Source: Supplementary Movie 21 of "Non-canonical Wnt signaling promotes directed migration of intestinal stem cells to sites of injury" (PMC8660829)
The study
The authors film intestinal stem cells (ISCs) in whole guts dissected from adult female flies and kept alive in culture medium, and test how signalling proteins, including the receptor-like protein Otk (the fly orthologue of mammalian Ptk7) and the Wnt pathway protein Dsh, affect the cells' shape and movement.

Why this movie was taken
It belongs to an experiment in which undamaged guts are bathed in a recombinant extracellular fragment of mouse Ptk7 (1 µg/ml, added 30 min before imaging and kept on throughout), here with a pathway gene knocked down in the ISCs by RNAi. The text links this movie to knockdown of Otk or Dsh; which of the two is shown is not certain. The single greyscale panel most likely shows LifeAct-GFP, a label for filamentous actin, expressed in ISCs. Spinning disk confocal imaging of the posterior midgut; 15 frames, 10 min apart, with a printed clock (hours:minutes:seconds) from 00:00:00 to 02:20:00. No scale bar is visible.

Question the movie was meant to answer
How do the shape, edges and actin signal of these knockdown ISCs behave over time in the presence of extracellular Ptk7?

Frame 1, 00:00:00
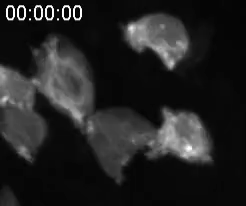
Intestinal stem cells sit at the base of the fly midgut epithelium, wedged between the basement membrane and large enterocytes, which are unlabelled here and so form the dark surroundings. The stem cells divide to replace lost gut cells. In undamaged guts they are usually fairly stationary, whereas damage can prompt them to extend actin-driven protrusions and move. Here there is no damage; the guts have instead been in extracellular Ptk7 for 30 minutes, so this is not an untreated baseline. If Ptk7 acts on stem cells through Otk or Dsh, removing that component should blunt any shape response.

The cells are compact and angular, some singly and some in a contacting chain, and none has a long protrusion. LifeAct-GFP, the likely label, is concentrated at pointed corners, in small puncta and along parts of the edge, probably marking cortical actin and sites of attachment or incipient protrusion. The boxed cell has short, ragged projections toward its dimmer neighbour and a strong actin focus beside a rounded dim area that is probably the nucleus. The differences in brightness between cells could reflect reporter level, depth or cell state as much as actin content. One frame cannot show whether these edges are active or static.

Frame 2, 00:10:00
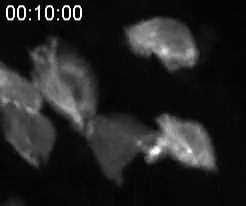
The stem cells are remodelling their actin cortex locally while staying in place, so the knockdown has not frozen their edges. The boxed cell's ragged projections toward its dim neighbour have become a stubby lobe with an intense LifeAct focus, while the focus beside the presumed nucleus remains but is smaller. Fresh actin assembly could be pushing the lobe out, or actomyosin could be gathering it in; its reach has barely changed, so neither is established. Actin usually turns over within a minute or so, so foci seen ten minutes apart need not be the same structure.

The isolated cell has lost its bright, pointed lower corner, which is now blunt, and its strongest signal lies along the concave edge. Actin puncta now line the contact between the two leftmost cells, perhaps at their junction. Those cells' small shifts could be gut movement or a focus change. The dim central cell holds its shape, and no cell has grown a long protrusion.

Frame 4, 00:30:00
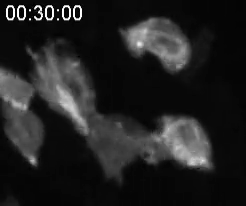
The stem cells keep redistributing actin without converting it into sustained advance. The boxed cell's intense lobe splits into separate foci by 20 minutes and is dim by 30, with its reach hardly changed. LifeAct now concentrates at that cell's opposite lower corner, so the lobe was probably a transient assembly rather than the start of a lasting protrusion.

The elongated cell builds a thick LifeAct-rich bundle along its axis toward the dim central cell, mostly in the last 10 minutes. This could be an actomyosin cable bearing tension, though a fold or overlapping cell edge could look similar. Its far end bears a thin spike, and the isolated cell has sharpened one tip, but both extensions are short.

Puncta between the two leftmost cells have merged into a more continuous band, consistent with reinforced junctional actin. The lower of these cells has narrowed, perhaps by contraction or a focus change. Without a control, none of this shows whether the knockdown blunts a Ptk7 response.

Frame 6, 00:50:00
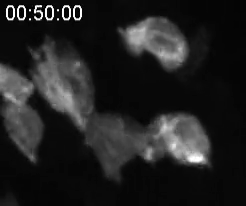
The stem cells are still shifting actin between sites without advancing, but one assembly now outlasts the rest. At the boxed cell's lower corner, LifeAct brightens sharply into two foci by 40 minutes and consolidates into one intense patch by 50. The corner does not extend, so this actin is probably contractile or adhesive rather than driving protrusion, though short-lived pushing between frames would be missed. The same cell also regains a small focus at the lobe facing its dim neighbour, so that site can be reused.

The elongated cell's bundle dims and spreads by 50 minutes, which argues against a long-lived cable, although a focus change could contribute. At its opposite end, the ragged edge and short spikes are remodelled with little net gain. The junctional band between the two leftmost cells also weakens, so its apparent reinforcement was transient. The isolated cell loses its bright punctum but keeps its short pointed tip.

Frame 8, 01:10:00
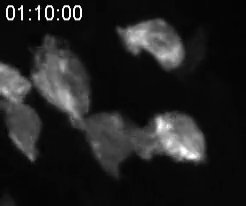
The boxed stem cell is concentrating its actin along the side facing its dim neighbour, while its outline advances little. Its upper focus brightens by 60 minutes and stays bright, and by 70 the lower-corner patch has spread into an oblique band, leaving a nearly continuous LifeAct-rich zone. Some LifeAct-rich structure has thus persisted at this corner for about 40 minutes, which fits a contractile or adhesive cortex better than a brief protrusive burst, though myosin and adhesions are not labelled.

The lobe between the two cells loses its focus and now matches the dim neighbour in brightness, so my assigning it to the boxed cell is uncertain.

The two leftmost cells rebuild actin at their contact: the band there flares at 60 minutes, brighter than it was at 30, and partly subsides by 70. That junction therefore also works in pulses at a fixed place.

The elongated cell's axial bundle is fainter at 60 minutes but clear again at 70, so its earlier dimming was weaker evidence against a lasting cable than I suggested; reassembly or a focus change could explain it. Its ragged spikes shorten into a blunter, frayed end. The isolated cell's tip broadens without real extension. The cells' small common shift probably reflects gut drift, not migration.

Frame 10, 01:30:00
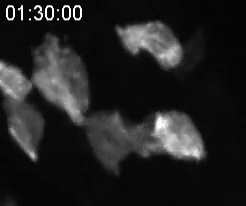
The stem cells keep using the same few cortical sites while the actin at each one rises and falls. In the bright cell beside the dim neighbour, the LifeAct-rich zone becomes weaker and more diffuse by 80 minutes. By 90 its upper focus is intense again, while the lower corner stays weaker than at 70. My earlier emphasis on one persistent structure is therefore better read as a persistent site whose actin is repeatedly rebuilt, although focus changes could contribute.

The lower leftmost cell strengthens the actin along its outer edge: its tip brightens by 80 minutes, and a longer band runs along the edge by 90. The tip gains little lasting reach, so this probably reflects cortical tension or basal adhesion rather than advance. The elongated cell's axial bundle loses its peak brightness, but LifeAct now fills the tip nearest the dim central cell, perhaps stabilising a contact. The isolated cell keeps its pointed corner, and no cell makes a long protrusion or clearly migrates.

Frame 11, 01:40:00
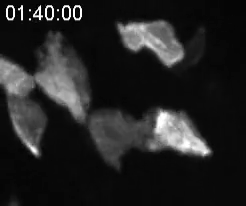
The bright stem cell changes from a rounded body to a tapered wedge, its largest shape change in recent frames. Its outer shoulder draws in while its far lower corner, away from the dim neighbour, sharpens and gains a little reach beyond the shared tissue drift, roughly a tenth of the cell's length. LifeAct also spreads through the body toward that tip and obscures the dim area thought to be the nucleus, while the intense focus on the neighbour-facing side persists. Contraction of the shoulder together with actin assembly at the tip could produce this. However, other cells, including a very faint one beside the isolated cell, also look brighter in this frame, so a focus change probably contributes to the brightening, and one interval cannot show lasting extension.

The lower leftmost cell lengthens its actin-rich edge: the band now climbs from the tip most of the way toward the contact with the upper cell, about twice as bright as the cell's interior along much of its length. It has spread upward from the tip since 01:20, as expected if cortex is recruited progressively along one edge.

The isolated cell now shows a sharp actin outline and an internal bright line where a LifeAct-rimmed dim oval, probably the nucleus, lay until about 01:20. The line could be that rim seen at another depth, a membrane fold, or a boundary between two apposed cells. No cell body clearly migrates.

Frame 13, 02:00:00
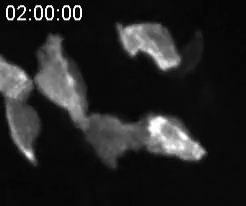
The bright stem cell keeps its tapered form for another 20 minutes, so the wedge was not a one-frame tilt, but its tip gains no clear reach once tissue drift is allowed for and ends blunter. Its LifeAct withdraws from the cell centre by 01:50 and by 02:00 forms an uneven rim around a dim oval, probably the nucleus reappearing. The neighbour-facing focus persists, and a second strong streak forms along the opposite side. This fits actin returning to a tension-bearing cortex, although a change in focal depth could also expose the oval.

The lower leftmost cell completes its actin edge: by 01:50 the band is continuous from the tip to the contact with the upper cell, where LifeAct also strengthens along an oblique line. Because the band grew upward from the tip, it is less likely to be a process sent down by the upper cell, though overlapping edges are not excluded.

The elongated cell extends its narrow end onto the dim central cell by 01:50 and still touches or overlaps it at 02:00, supporting a maintained contact rather than free migration. By 02:00 a new bright ridge runs between its bright body and its dim flank, on the other side from the early axial bundle. The dim flank and the opposite end narrow; the flank may be thin cytoplasm or a dimmer cell beneath.

The isolated cell's internal line breaks into puncta and then blurs, which gives little support to a lasting boundary between two cells.

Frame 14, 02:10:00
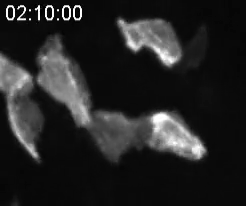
The stem cells are drawing actin back to their edges and corners at sites they have used before, again without moving forward. In the lower leftmost cell, the arc that already joined the tip to the contact with its upper neighbour becomes about a quarter brighter, while most of the cell's interior does not brighten. This is therefore more likely local enrichment at the edge than an overall gain in signal. Junctional and cortical actin may be mechanically coupled there, although overlapping edges could look continuous.

The bright cell's neighbour-facing focus spreads into a cap around its shoulder, and its far tip regains a strong focus while the streak along the opposite side thins. The tip gains no reach, so this actin more likely supports tension or adhesion than protrusion.

The isolated cell brightens at its corners and concave edge, but its shift mostly matches the tissue drift. Its internal line remains faint, leaving its origin unresolved.

The elongated cell keeps the ridge along its dim flank, now running into a brighter, blunter narrow end. That end still abuts the dim central cell but overlaps it less, so contact persists without further extension.

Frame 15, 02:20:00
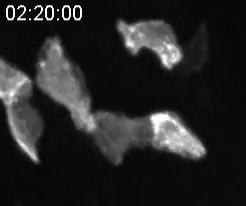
The stem cells end the movie still rebuilding actin at the same corners and contacts, without advancing. The bright cell's cap spreads down its neighbour-facing side while its far-tip focus dims, so actin again shifts between existing sites. In the isolated cell, the solid corner band breaks into puncta around a small dim core, perhaps a ruffle or membrane fold; its internal line is no longer distinct, further weakening the two-cell reading.

The elongated cell loses the ridge along its dim flank, while its LifeAct-rich narrow end again slightly overlaps the dim central cell. That contact therefore outlasts the ridge, although a focus change could hide it. The leftmost cells' junctional band thins and gains a focus where it meets the lower cell's persistent edge arc, possibly a tension-bearing vertex.

Across 140 minutes, cortical actin stays dynamic but no cell forms a clear long protrusion or migrates. This could mean that the knocked-down protein is needed for a Ptk7 response, but undamaged guts are quiet anyway, so Ptk7-treated controls without knockdown are required. The two candidates also predict different things. After gut injury, enteroendocrine cells shed the N-terminal part of Otk, which activates non-canonical Wnt signalling in stem cells (PMC9834240). Added Ptk7 might therefore stand in for missing Otk, but should not bypass loss of Dsh if the signal runs through it.

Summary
Intestinal stem cells lie at the base of the gut epithelium, where actin assembly can push out protrusions and actomyosin with adhesions can hold or reshape cell edges. In this knockdown gut, bathed in extracellular Ptk7, the cells kept rebuilding actin (likely LifeAct) but stayed in place. Early on, the elongated cell had ragged spikes and an axial actin bundle that peaked near 00:30. The bright cell built actin at its far lower corner from 00:30 to 01:10, then mainly along its neighbour-facing side. Between 01:30 and 01:40 it changed from rounded to wedge-shaped, its tip gaining about a tenth of a cell length at most, and it stayed tapered to the end. From 01:20 the lower leftmost cell built an edge band upward from its tip; it reached the contact above by 01:50 and brightened at 02:10. The elongated cell's total width fell by about a fifth, mainly as a dim flank receded, and it showed a short-lived ridge beside that flank at 02:00 to 02:10. Recurring actin at corners and contacts fits tension or adhesion better than sustained advance, although myosin and adhesions were not labelled. A common brightening at 01:40 suggests that focus varied.

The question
The movie answers the descriptive question clearly at this time resolution: cortical actin is dynamic, shapes change modestly, and no cell forms a clear long protrusion or migrates. Comparing 00:00, 01:30 and 02:20 shows the cells keeping their relative positions, while 01:30 and 02:00 show the main reshaping. Ragged projections at 00:00 and 00:30 are mostly gone by 02:00. Protrusions lasting less than ten minutes could be missed.

Whether knockdown blocks a Ptk7 response is only partly addressed. Supplementary Movie 7 (LifeAct, undamaged gut without Ptk7) also shows cells that keep simple shapes with small shifting foci, so lack of protrusion is what no response would look like, whatever the cause. In Supplementary Movie 20, which appears to show the same label, a cell's tip advances by about two-thirds of a neighbouring cell's length over 90 minutes, so such extension is detectable at this frame interval; its treatment is not given in the text available here, so it cannot serve as a named control. The quiet behaviour fits a need for Otk or Dsh. After injury, enteroendocrine cells shed the N-terminal part of Otk, which promotes non-canonical Wnt signalling in stem cells (PMC9834240), so added Ptk7 might replace missing Otk but should not bypass missing Dsh if Dsh carries the signal. Matched Ptk7-treated guts without knockdown are required, and this movie cannot separate the two genes.

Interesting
1. The lower leftmost cell's edge actin spreads from the tip to the contact between 01:20 and 01:50 and stays to 02:20, about twice as bright as the interior. This could be a polarised tension-bearing cortex or basal adhesion. A thin process of the brighter upper cell is less likely, because the band grew from the far end, but it is not excluded. I am fairly sure of the pattern, unsure of the cause. Myosin and integrin reporters, a membrane marker and laser cutting of the arc would test it.

2. The contact between the two leftmost cells seems to reorient, from a band across their interface at 00:30 to an oblique line from 01:50, enclosing a dim compartment at 02:20. The lower cell may be spreading along its neighbour, or the cells may overlap. My confidence is low. A membrane marker, E-cadherin imaging and full z-stacks would distinguish these.

3. Bright cells contact much dimmer ones throughout, and a very faint crescent lies beside the isolated cell. These could be stem cells with differentiating daughters, unequal reporter levels or depth differences. In regenerating anterior midgut, differentiating enteroblasts often share extended contact with a progenitor that expresses the reporter strongly (PMC5510897), which makes the first idea plausible. The brightness difference is clear, identity is a guess. Delta and Notch-reporter staining with lineage tracing would test it.

